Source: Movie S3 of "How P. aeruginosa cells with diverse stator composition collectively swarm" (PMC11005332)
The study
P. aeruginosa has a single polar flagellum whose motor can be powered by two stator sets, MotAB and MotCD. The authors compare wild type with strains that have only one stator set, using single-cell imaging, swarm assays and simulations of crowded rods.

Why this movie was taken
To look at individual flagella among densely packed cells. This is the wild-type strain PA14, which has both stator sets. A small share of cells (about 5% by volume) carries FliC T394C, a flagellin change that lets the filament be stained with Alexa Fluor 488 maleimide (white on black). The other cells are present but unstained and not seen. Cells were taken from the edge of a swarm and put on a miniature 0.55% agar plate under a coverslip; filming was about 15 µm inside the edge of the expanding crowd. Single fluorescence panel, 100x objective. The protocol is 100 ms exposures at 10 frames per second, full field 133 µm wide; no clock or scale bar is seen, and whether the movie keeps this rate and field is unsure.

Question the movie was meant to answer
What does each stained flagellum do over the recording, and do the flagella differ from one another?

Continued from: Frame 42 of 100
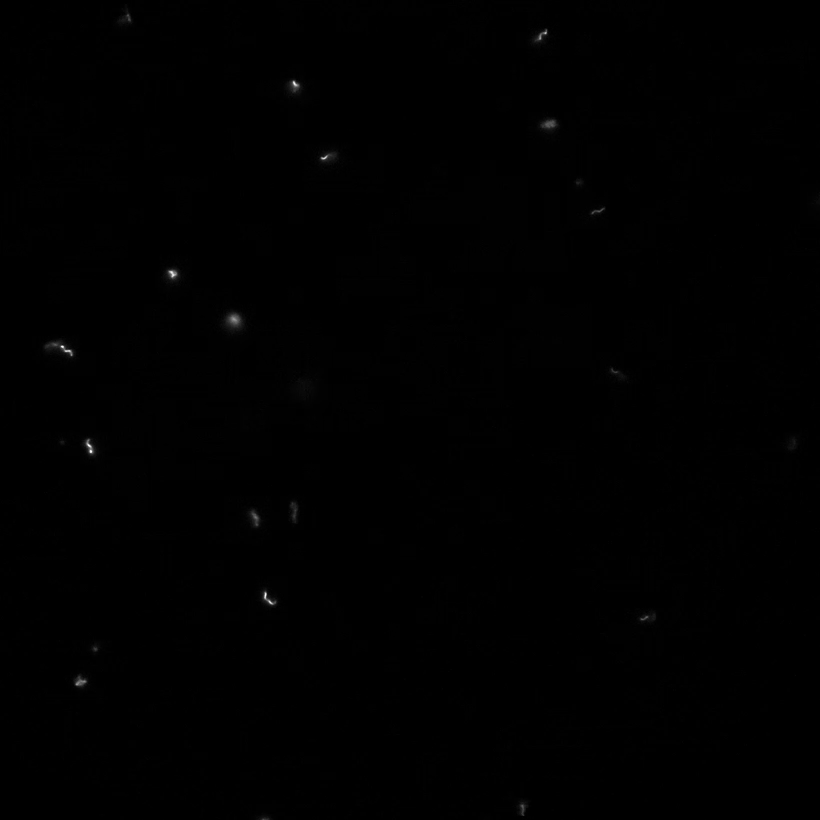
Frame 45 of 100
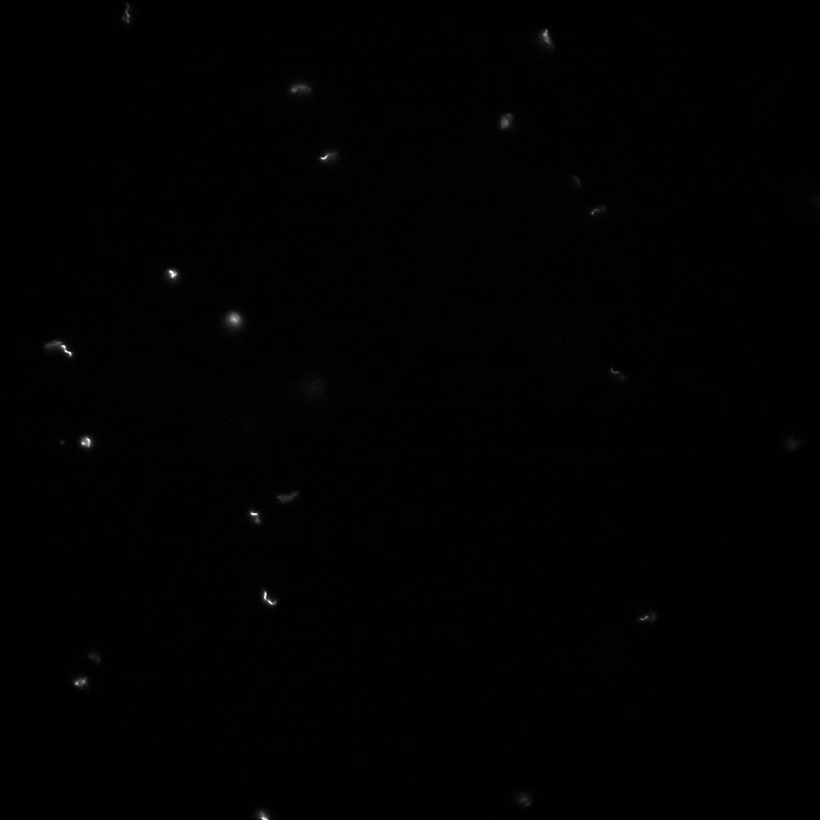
Over about 0.3 s, the runs break up. The crisp wave below the left-edge pair, which had just travelled, smears lengthwise and then closes into a small ring almost in place. Its motor was probably turning again without progress as the cell tipped end-on or the filament coiled. The dim filament lower in the crowd jumps roughly 3 to 4 µm in one exposure, then mainly swings round.

At the upper right, the recent traveller moves about 5 µm while bunching into a compact spot, nearly pauses, then goes another 3 µm and shows lobes. This looks like a swim-pause-swim path, with tilting, a motor reversal or collisions all possible.

Beside the dim filament, the long-smeared one sharpens into a short bright segment, probably as its motor slowed. The left-edge pair keeps its new line, so it has settled again. Several parked filaments persist, but one fine wave at the upper right bends in the last exposure, so parked is not always permanent.

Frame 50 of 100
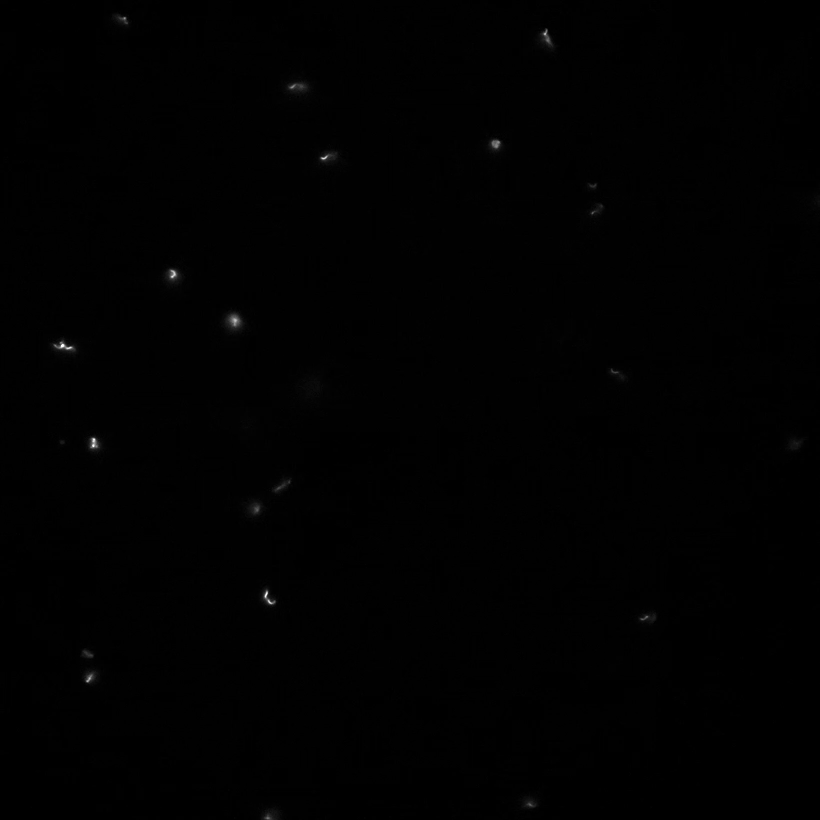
The upper-right traveller now shuttles, the best sign so far of a motor reversing. Its cell goes about 4 to 5 µm in one exposure, retreats about 5 µm over the next two, then heads out again and ends within about 1.5 µm of its first turning point. Its filament shifts from compact to a dim, bent form and back to a spot. A polar motor switching between pushing and pulling would produce this path without the cell turning round, although two collisions could mimic it.

Lower in the crowd, the short bright filament did not stay slow: it blurs to a glow in the same exposure in which the dim filament beside it folds up. The dim cell may have bumped and tilted its neighbour, so this change may be mechanical. The dim filament later opens into a narrow line.

The ring below the left-edge pair becomes stacked lobes while shifting only about 1.5 µm, so its cell is still held. Several parked filaments do not change.

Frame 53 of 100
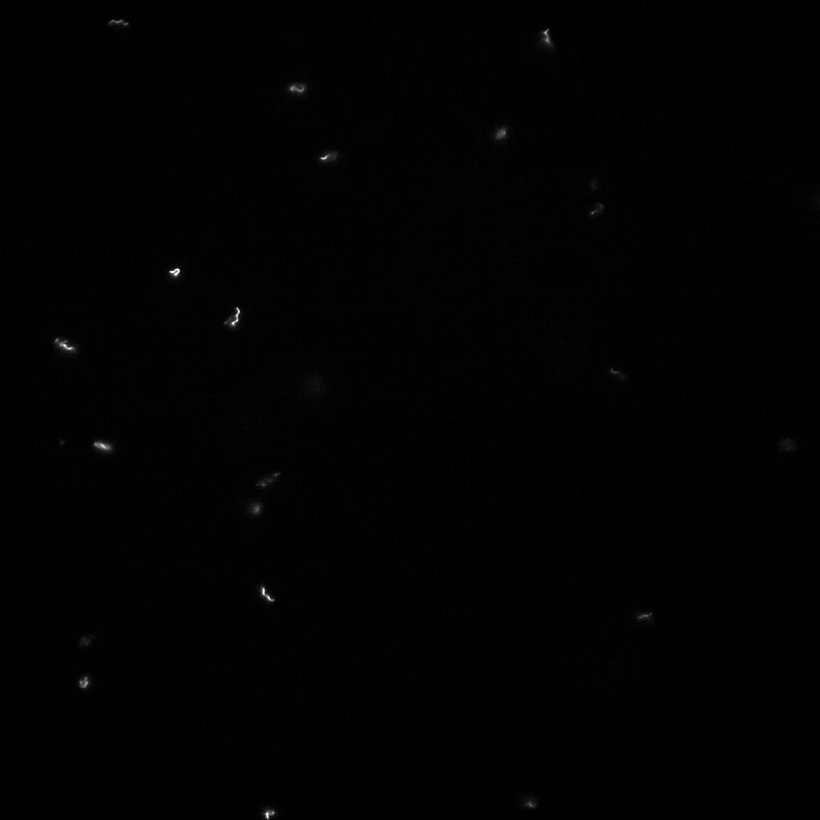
Several wild-type motors seem to slow while their cells stay put. The glow near the group's middle becomes a spindle in one exposure, then a zigzag, then a crisp wave about 3 to 4 µm long with a fainter branch. Its cell probably tipped flat first, and the motor then slowed in steps. It has made this cycle before without leaving its place, so the cell is held but not inactive. Just above it, a small ring sharpens into a clear loop.

The filament below the left-edge pair does the opposite, going from lobes to an angular mesh to a smooth spindle within about 2 µm. Its motor is probably turning faster again, still with little progress.

The left-edge line was not a lasting arrangement: it parts into two stacked waves, then closes again, supporting two filaments caught together. The upper-right traveller stops shuttling and moves only about 2 µm, so its run was brief. Several parked filaments persist.

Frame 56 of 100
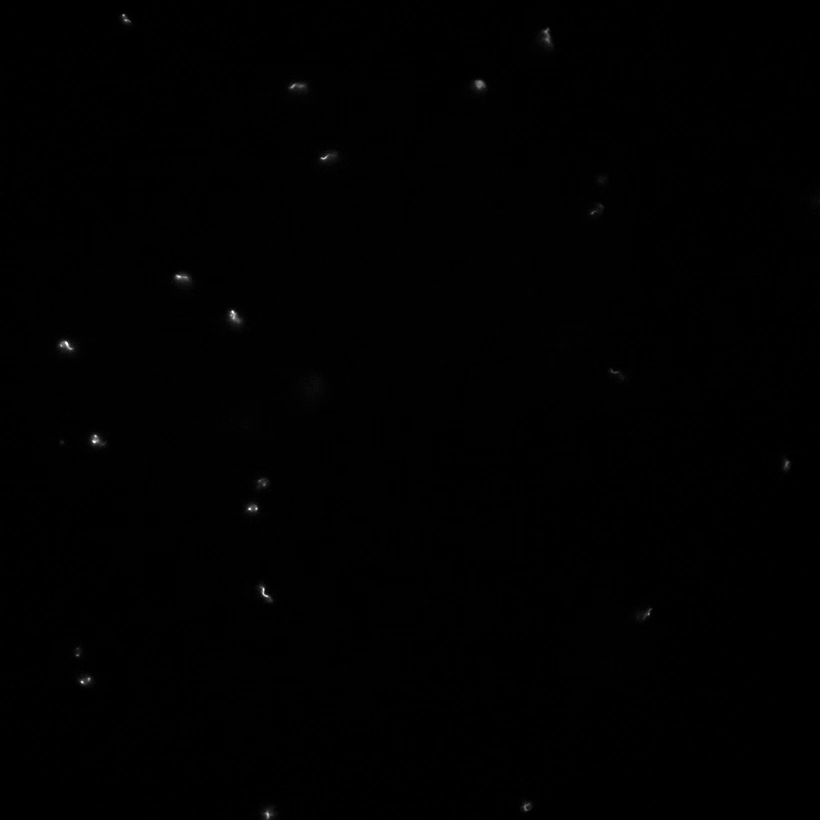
Rotation and progress come apart again: filaments near the group's middle rework in place while the upper-right traveller makes a clean run. That cell covers about 9 µm in near-equal steps of roughly 3 µm per exposure, about 30 µm/s if the stated rate holds. Such an even pace fits its own motor's thrust better than random shoves, though collective flow could help. My last note read its slowing as the end of a run, but it was only a pause.

The crisp wave near the group's middle blurs to a wedge, then a 4 µm smear, then compact lobes, so its slowing was brief; its motor probably sped up again while the cell stayed held. The loop just above opens into a short bent wave, then blurs, shifting about 1.5 µm.

Lower in the crowd, the dim narrow line folds into a small ring within one exposure, and its neighbour's glow later resolves into two spots, probably by tilting or slowing. Several parked filaments remain unchanged.

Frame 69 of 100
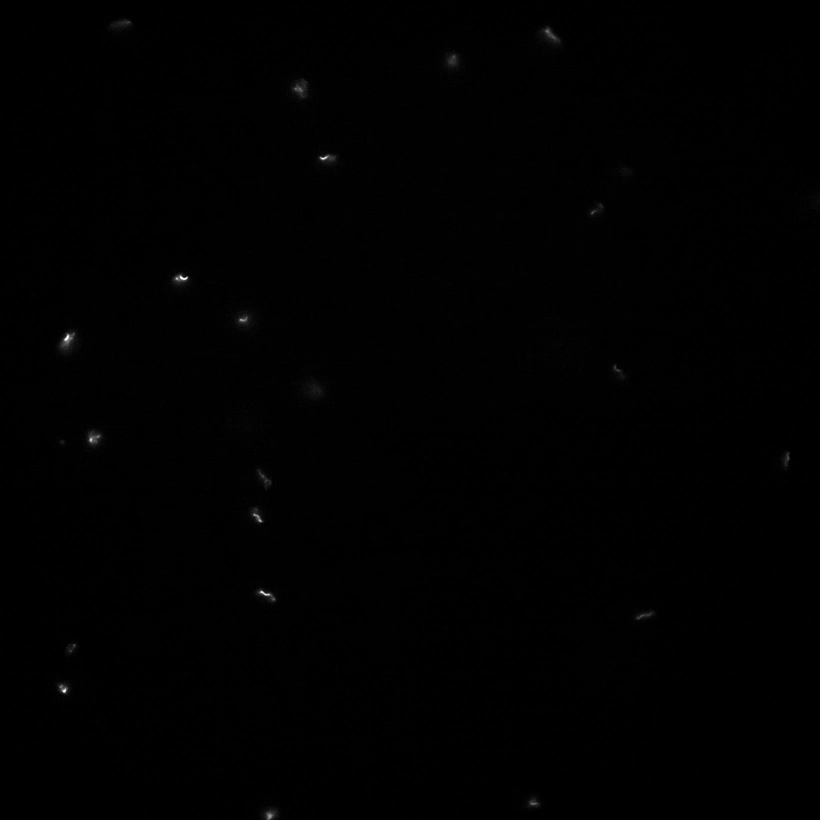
Over about 1.3 s, most labelled wild-type cells stay held while their motors apparently slow and restart one by one, so stopping is often temporary. The filament near the group's middle sharpens into a crisp wave, breaks into a tangle, then shrinks to a short arc, all within about 2 µm. Its motor probably slowed, turned unevenly, and slowed again. Just above it, a filament blurs, then settles into a sharp U that lasts about 0.8 s, to the end of the interval, probably a new stall or a filament trapped against the cell.

At the bottom of the group, a crisp wave pivots through about 30° without blurring, mostly in mid-interval. Slow rotation or pressure from unseen neighbours could turn it.

The left-edge pair swings from a line into a hook, then blurs, still together, consistent with mechanical coupling. Near the top, a compact filament I take to be the recent traveller goes out about 2 to 3 µm, drifts back, then moves 5 to 6 µm late in the interval: a reversal or a rebound.

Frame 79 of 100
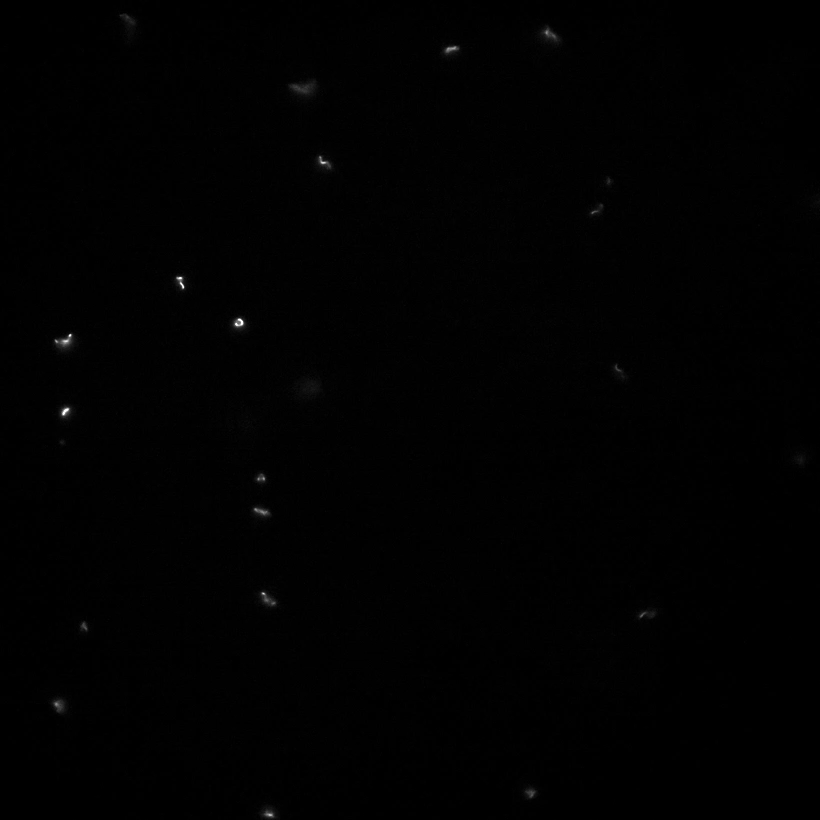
Over about 1 s, held wild-type cells mostly change filament form without travelling, and several long holds end. The U-shaped filament above the group's middle stays sharp for nearly the whole interval, then refolds into a bent hook within about 0.2 s. A bright arc higher up, unchanged until now, becomes a short wave in one exposure. At the bottom of the group, the long-crisp wave turns at the start into an even, widened band with two bright fixed ends and keeps that form for about 0.9 s. Its middle is probably rotating while the ends are held, or it arches out of focus.

The filament near the group's middle goes from a chevron to a U to a compact spot, then resolves into a clear ring about 1.5 µm across. Its compactness lasts several exposures, fitting coiling, wrapping or a helix tipped end-on.

The filament below the left-edge pair opens into a mesh, sharpens to an arc, then moves about 5 µm, mostly in 0.3 s, before settling as a short piece. Its cell probably swam until blocked. The left-edge pair spreads into a shallow V and holds. At the right edge, one filament fades, probably by leaving focus. Two fine upper-right filaments remain parked.

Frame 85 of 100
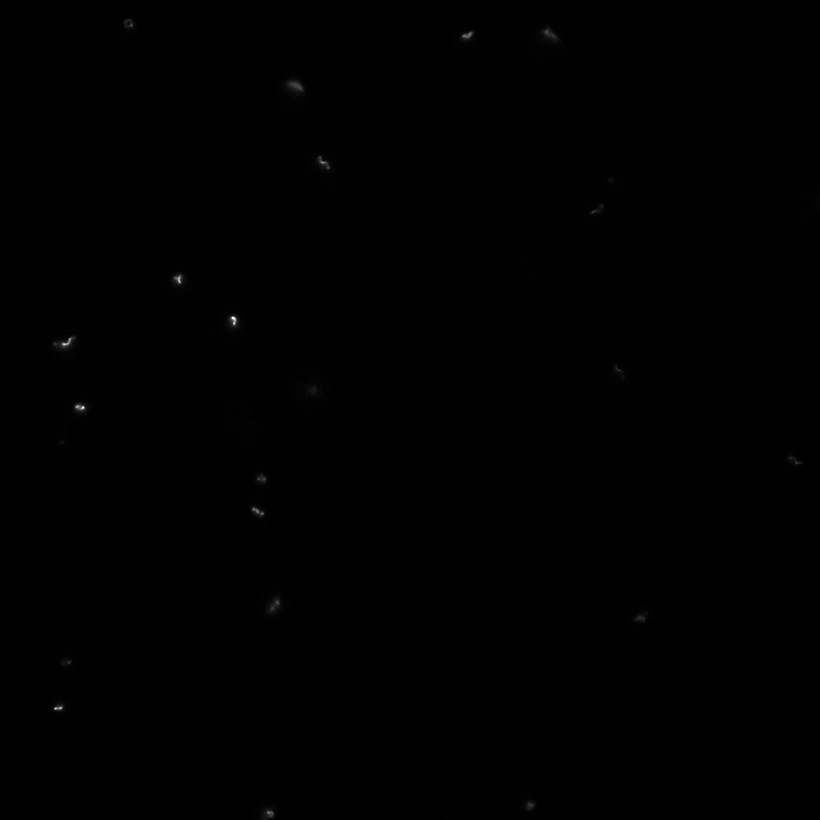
The held wild-type motors keep turning in fits and starts. The ring near the group's middle breaks up at once, reopens as an arc that lasts two exposures, then bunches into a wedge and ends as a hook, shifting only about 1 µm; this unwinding makes a fixed wrap around the cell body less likely. The bent hook above it shortens into a bar, held for about three exposures, then a small Y, probably tilting or turning slowly. At the bottom of the group, the filament with bright fixed ends crumples, smears and swings round, so its long hold is over. Below the left-edge pair, the short piece splits into lobes and creeps about 2 µm, so its block was brief.

At the lower left, a faint filament first edges about 2 µm toward the top, then turns and travels 8 to 9 µm the other way in about 0.4 s. A motor reversal fits, though a rebound could mimic it.

The right-edge filament returns as a clear wave, supporting the focus explanation for its fading. The left-edge pair sharpens in place, and the crisp wave in the upper part of the group and two fine upper-right filaments stay parked.

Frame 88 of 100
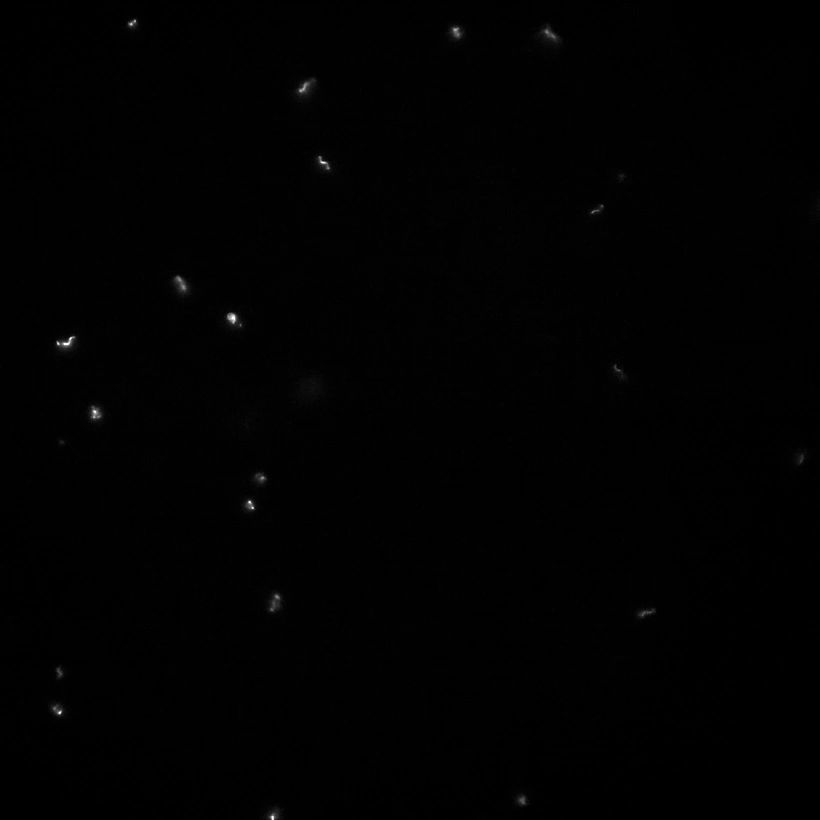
Over about 0.3 s, wild-type motors again appear to switch rotation state one by one while most of their cells stay held. The Y-shaped filament above the group's middle becomes a soft spindle within one exposure, shifting only about 1 µm, and stays soft. Rotation against a blocked cell would smear it, but two brighter bands already lie inside it, nearly one helical pitch apart by the end of the interval; steady fast turning should even these out. It may instead have swung over and stopped slightly out of focus. The hook near the group's middle holds for two more exposures, then swells into a bright blur with a short tail, perhaps as its motor restarts or the filament tips.

Above the parked crisp wave in the upper group, a broad smear narrows and becomes a sharp wave lying across its old axis, so that motor probably slowed as the cell swung. Below the left-edge pair, the lobed filament advances about 3 µm, mostly in one exposure, and becomes a speckled mesh, consistent with uneven rotation during a short advance.

The right-edge filament dims again, probably leaving focus. The left-edge pair and several parked filaments hold.

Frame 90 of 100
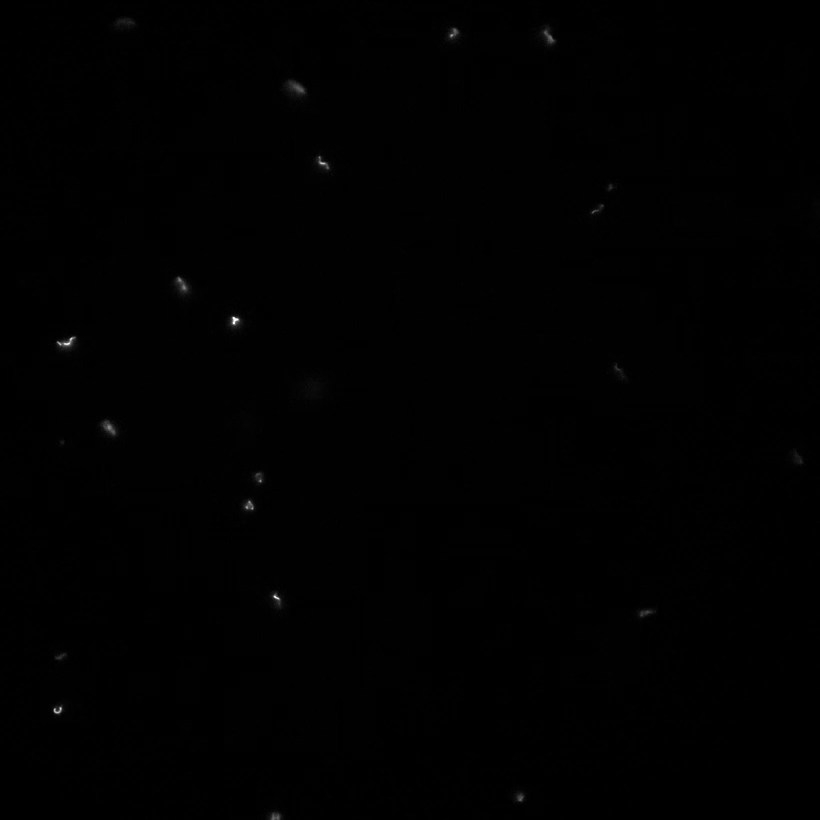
Over about 0.2 s, wild-type motors keep switching individually, but the spindle above the group's middle now looks parked rather than spinning. Its two brighter bands stay at the same points, about one helical pitch apart, and become clearer, so it is more likely a stopped helix slightly out of focus, or one wrapped on its cell, than a filament in sustained rotation. The wave that had just sharpened near the top spreads into a wedge and then a soft oval, so its slowing was brief.

The bright blur near the group's middle resolves into a small ring, then a three-lobed form, almost in place. This makes tipping end-on more likely than a sustained restart. Lower down, a lobed smear sharpens into a short bar and holds for two exposures, probably as its motor slows.

Below the left-edge pair, the mesh becomes a loop, then a smooth spindle. It advances about 3 µm first, then shifts only about 1 µm, as if a swimming cell met resistance while its motor kept turning. The faint lower-left filament steps about 3 µm back toward the top, through reversal or rebound. The left-edge pair and parked waves hold.

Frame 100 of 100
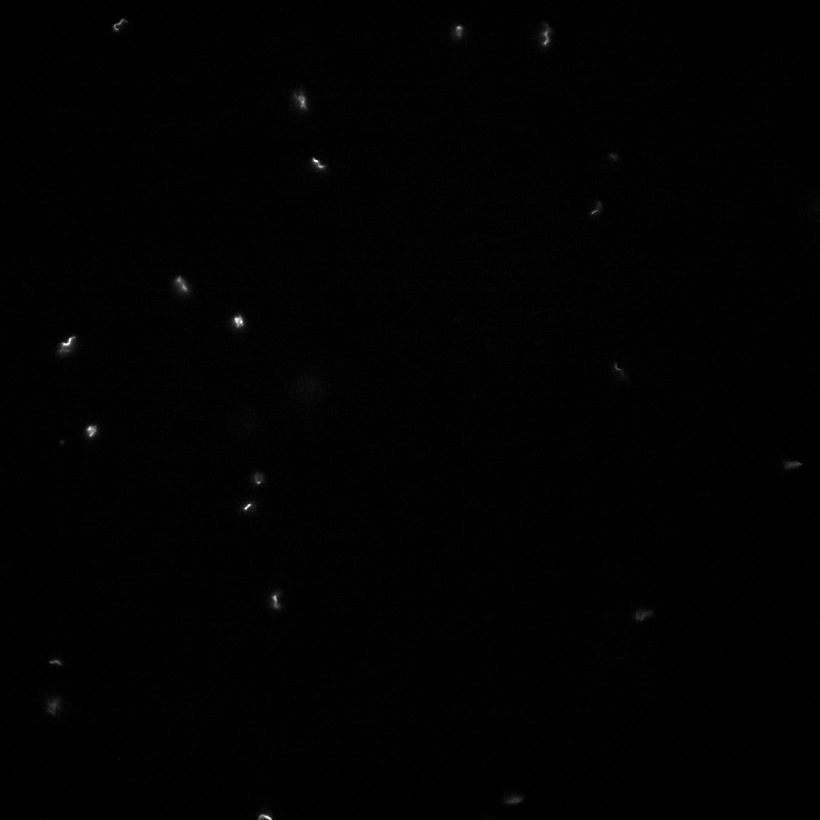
The wild-type motors still act individually at the end: some keep turning, some slow or restart, and few cells make lasting headway. Above the group's middle, the spindle keeps its place and its two bright bands, 1.4 to 1.5 µm apart, for about 1 s. A rotating helix would average these bands away, so its motor has probably stopped, with the filament slightly out of focus or wrapped on the cell; a soft outline alone does not show rotation.

Below the left-edge pair, the spindle breaks into lobes, advances about 4 µm toward the top, then returns as far within about 0.2 s and ends compact, so its cell reversed or rebounded. At the lower left, a sharp U holds for half the interval before blurring into a mesh, probably as its motor restarts. The left-edge line parts, leaving one sharp zigzag beside a blurred filament, so mechanical coupling need not mean a shared motor state.

The upper group's parked wave changes its bends in place, probably by slow turning or rocking. Flagella therefore differ from one another and over time, but these frames cannot show whether MotAB or MotCD drives either state.

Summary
In wild-type *P. aeruginosa*, a motor powered by MotAB and MotCD turns one polar filament, and the filament's thrust must overcome drag and blocking by packed, unstained neighbours. If the 10 frames per second rate holds, the movie covers about 10 s. The parked wave's pitch, about 1.5 µm, matches published *P. aeruginosa* filaments (PMC11633141), so the stated field fits. At 0 s the stained FliC T394C filaments already range from crisp waves to smears. By about 1 s, parked filaments stand apart from travelling ones, and this split lasts although some cells change group. From about 2 to 5 s, several filaments pass between wave, spindle, mesh and ring, often without leaving their place. Runs are short: one cell moves about 5 µm near 4 s, and another shuttles near 4.5–5 s, then runs about 9 µm by 5.5 s. After that, held cells mostly change form in place, and several filaments parked for seconds are freed or refold near 7–8 s. Motors therefore seem to act individually, and crowding often separates rotation from progress.

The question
The movie answers this partly. It shows clearly that the flagella differ: the fine filament at mid-height on the right keeps nearly the same bends in frames 1, 34, 42, 69 and 100, while the filament below the left-edge pair repeatedly changes form and place (frames 22–45, 79–100). Others rework in place (near the group's middle, frames 34–90), probably spin while held (near the top, frames 14–22) or travel (frames 50–56). Individual filaments also change over time. What each motor does is inferred. Cell bodies are unseen, and 100 ms exposures cannot give rotation rate or direction or fully separate stalling, tilting, wrapping and defocus. Wild type alone cannot assign behaviour to a stator set. In the paper's companion movies, one per strain, filaments with only MotCD seldom hold still, while those with only MotAB mostly stay put and change slowly; wild type lies between, a hint rather than a test.

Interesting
1. Smeared does not always mean spinning. The spindle near the top (frames 14–22) is blurred nearly evenly, as expected for a motor turning for almost 1 s against a blocked cell. The one above the group's middle (frames 88–100) looks similar but keeps two fixed bright bands about one pitch apart, so it is probably stopped and slightly out of focus, or wrapped. Confidence is moderate. Millisecond imaging with a membrane dye would test both.

2. A lasting pair. Two filaments at the left edge stay together to the end, yet sometimes differ in sharpness (frames 38, 100). The fluorescence there does not rise when they separate near frame 20, so both were probably present from the start. They may belong to touching cells, to one predivisional cell with a flagellum at each pole, or to a cell with two polar flagella, reported under mechanical stress (PMC13584743). Confidence is low, because one unusually long filament is not excluded. A membrane dye would show whether one cell or two carry them.

3. Stops of many lengths. Holds range from about 0.3 s to several seconds with no clear gap: one U lasts about 1.6 s (frames 62–77), and one arc about 7.6 s before it refolds at frame 77. Long stops could be stalled motors without enough stators, trapped filaments, or filaments detached from cells. In soft agar, trapped *P. aeruginosa* cells swing their filaments between pores, where they can also lodge (PMC13188907). I am fairly sure of the pattern, not the cause. Labelled stators plus a cell stain, and relieving the crowding, would separate these.

